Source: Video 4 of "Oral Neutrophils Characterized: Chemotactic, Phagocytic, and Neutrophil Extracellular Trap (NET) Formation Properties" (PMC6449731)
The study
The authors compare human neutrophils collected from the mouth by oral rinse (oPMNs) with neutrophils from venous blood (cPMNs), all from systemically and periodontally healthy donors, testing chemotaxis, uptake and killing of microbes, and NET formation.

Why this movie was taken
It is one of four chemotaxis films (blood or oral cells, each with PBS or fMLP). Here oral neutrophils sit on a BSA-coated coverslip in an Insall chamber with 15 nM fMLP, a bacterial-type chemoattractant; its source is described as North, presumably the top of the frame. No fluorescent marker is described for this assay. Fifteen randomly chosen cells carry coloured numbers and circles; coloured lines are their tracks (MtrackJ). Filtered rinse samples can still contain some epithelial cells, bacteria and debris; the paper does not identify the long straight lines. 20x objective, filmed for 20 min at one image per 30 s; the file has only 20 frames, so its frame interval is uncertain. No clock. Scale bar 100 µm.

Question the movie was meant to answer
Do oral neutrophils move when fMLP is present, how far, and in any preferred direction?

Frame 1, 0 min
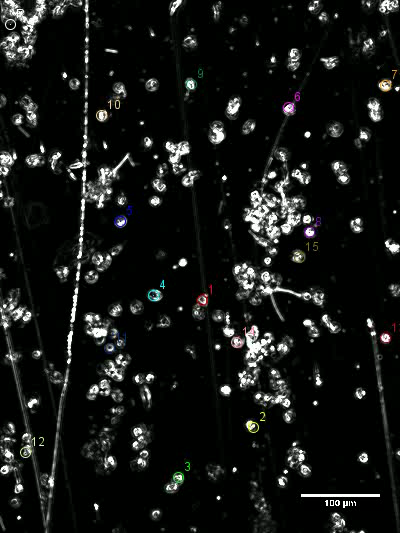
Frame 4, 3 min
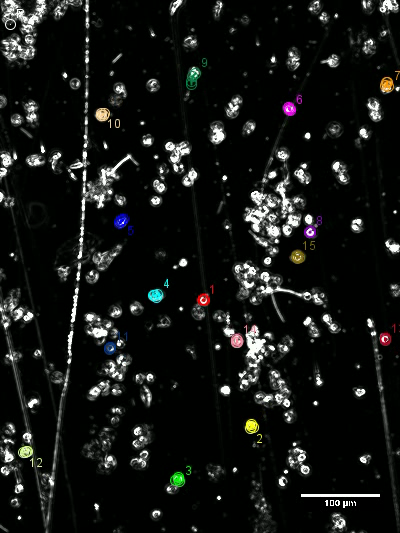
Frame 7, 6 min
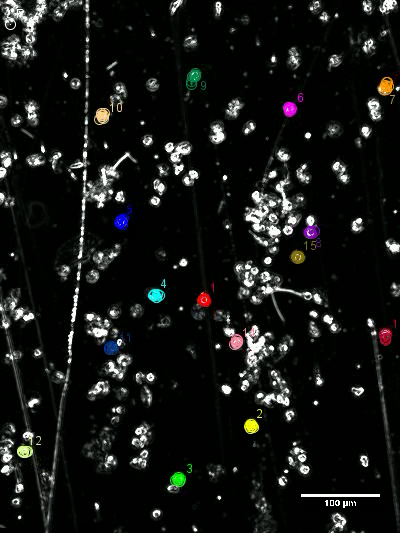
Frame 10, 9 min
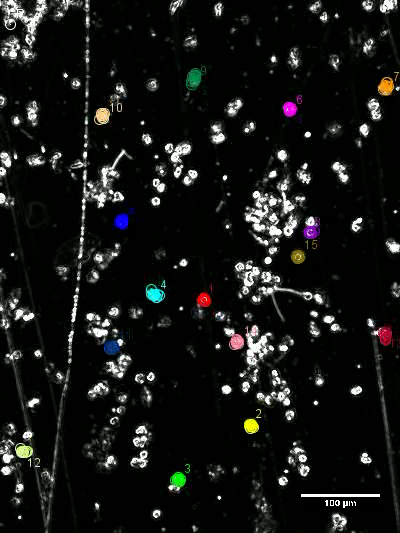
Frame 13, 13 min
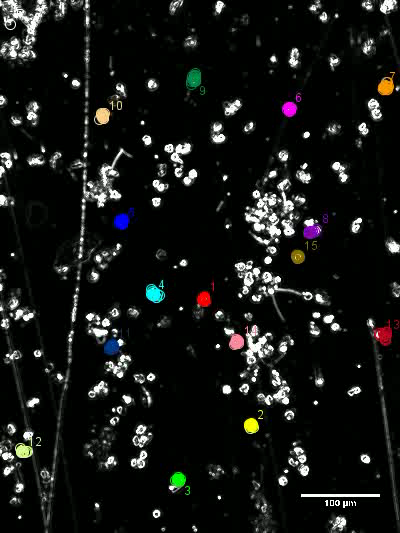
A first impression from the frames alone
Pale, broad cells become compact and strongly refractile one by one, even beside neighbours that do not. Seen: at 0-3 min several cells look pale, broad and granular, and some clump cells have a thin translucent outline around a bright core. By about 7-9 min one pale cell next to cell 1 is smaller and bright, while its near neighbour stays pale to 20 min. Two pale cells between cells 4 and 11 also brighten and contract by 11-13 min. The uneven timing over a short distance, while the central branched filament keeps its appearance, suggests a cell-state change in at least some cells and not only focus drift. Inference: possible causes are recovery of volume after osmotic swelling in saliva or rinse, retraction of a spread lamella, or shrinkage during death. The oral-PBS film reportedly shows a similar trend, so handling or transfer is a likelier trigger than fMLP.

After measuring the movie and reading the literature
Cells seem to shrink while focus drifts
A minority of broad objects among these mouth neutrophils (12 of 70) turn compact during the film, but focus changes at the same time and blood neutrophils do it more, so the film cannot show whether the cells really shrink.

What cannot be settled. Telling real shrinkage from a focus effect needs a focus-locked z-stack with a membrane or volume dye, which these files do not contain. Two substitute tests failed to support a simple focus account: in this movie compaction does not follow fixed-dot changes in time (r 0.12), nor are dots near compacting objects more altered (p 0.66; 8 against 29 objects).

What is seen. Twelve of 70 broad objects become clearly more compact, 3 widen and 55 change little. The clearest, a neighbour of cell 1, brightens in one step at frame 8 while its radius of gyration falls from 5.0 to 3.8 um. Two cells between 4 and 11 follow, one mainly at frames 8-11 and one gradually. The neighbour that stays pale also narrows.

What is wrong in the first reading. It used the branched filament as evidence of stable focus, but its arms fall to 0.59 and 0.47 of their starting signal. A bead chain touching the key cell halves between frames 6 and 8, as that cell switches. More widely, 46 of 95 fixed dots change by over 30%, in both directions, against 5 of 95 between adjacent early windows. Scratches fade, return or brighten. Contrast clipping leaves about three quarters of pixels near-black, and compression freezes some patches briefly, so gradual change can look sudden. Optical change is therefore shown; its causing the compaction is inferred.

Controls. Blood cells with PBS compact more often (23 of 49; 17 of 20 mid-sized tracked cells lose over 20% area), while 143 of 161 dots there fade. Blood cells with fMLP do it in 24 of 40, but crawling makes that count unreliable. Oral cells with PBS show 5 of 22, not significant. So neither saliva nor fMLP is needed, although single oral cells recovering from swelling are not excluded.

Judgement. Focus or tilt with clipping about 50%; real rounding with focus drift added about 35%; osmotic, recovery or death causes share the rest. The artefact label is my best bet, not a proof.

Source and literature. The passages read, and Figures 1, 2 and Supplementary Figure 1, give tracks, motility and viability, not shape over time. The nearest opened paper, PMC11219036, finds neutrophils spreading and then swelling after fMLP, the opposite footprint direction. Searches found no matching report. Staggered compaction without fMLP would be what is left as new, if a z-stack confirmed it.

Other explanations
1. Real rounding or retraction of settled cells, with focus drift added: about 35%. For: one-by-one timing, abrupt step in B, irregular final shapes in C; no spatial or temporal link to dot change in this film; 17 of 20 blood-PBS cells of 100-150 um2 lost over 20% area. Against: filament, bead and scratch changes; no membrane, height or volume readout.

2. Osmotic shrinkage from chamber conditions shared by oral and blood cells: about 8%. For: occurs with PBS and in blood cells. Against: neighbours in the same fluid differ; osmolality untested.

3. Recovery from saliva or rinse swelling: about 3%. Against as a general cause: blood cells never in saliva do it more often (23 of 49 against 12 of 70); rinse was 0.9% saline, then PBS and medium. Not excluded for single oral cells.

4. Death-related shrinkage: about 4%. For: representative oral viability 70.1%. Against: commoner in blood, where representative viability was 95.3%; no death dye in the films.

5. Compression alone: very low. 27% of bright 4-pixel blocks freeze at one step, with near-complete refresh at frame 13, which blurs timing; B's patch does update at frames 7-8.

6. fMLP as trigger: not needed, since it occurs in blood with PBS. Chambers, donors and fields differ, so rates cannot be compared strictly.

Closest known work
Nearest: PMC11219036 (opened, passages): human neutrophils given fMLP spread, lose 5-8% volume, then swell to about 15% above rest by 20 min; footprint rises monotonically. Same: human neutrophils, fMLP, similar duration. Differs: blood cells, real volume measurement, opposite footprint direction.

PMC6449731 (source, opened, passages): same films, no shape analysis in what was read.

PMC4340045 (opened, passages): same chamber and microscope model, 30 s interval, blood neutrophils, movement only.

PMC6471475 (opened, passages): review of neutrophil sphere-to-flat change within about 100 s; opposite direction.

PMC13757336 (opened, passages): oral neutrophils do not migrate to fMLP; static electron microscopy of surfaces.

PMC6109268 (search listing only): oral neutrophil activation and apoptosis.

What would be left as new: staggered compaction of settled neutrophils without fMLP, if real. Six searches found no report, but this film does not establish it.

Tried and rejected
Against my focus reading:
- Local dot change near compacting and other objects does not differ in any film: p 0.66 (8 v 29), 0.86 (2 v 5), 0.38 (23 v 22), 0.67 (2 v 1); the small groups have little power.
- Temporal correlation of compaction and dot change: main 0.12, oral-PBS -0.26, blood-fMLP -0.08; only blood-PBS 0.68.
- Fading and rising dots are balanced in the main film (24 and 22), so it is not a uniform loss of focus.
- Bright debris stays bright.

Against the cell-state reading: 55 of 70 broad objects change little; the pooled median Rg goes only from 5.40 to 5.31 um; their brightness falls more often than it rises (18 against 8).

Other:
- Timing against x or y: no significant correlation in any film (p 0.08 or more). Nearest neighbours switching together: p 0.031 here (12 objects), but 0.58, 0.12, 0.75 elsewhere; not relied on.
- Lateral drift at most about 0.6 px.
- Area segmentation is weak in clumped oral films: median ratio 0.94 and 0.98 (Video 3 scale misread there, corrected later).
- Two misplaced windows (F and G) discarded.

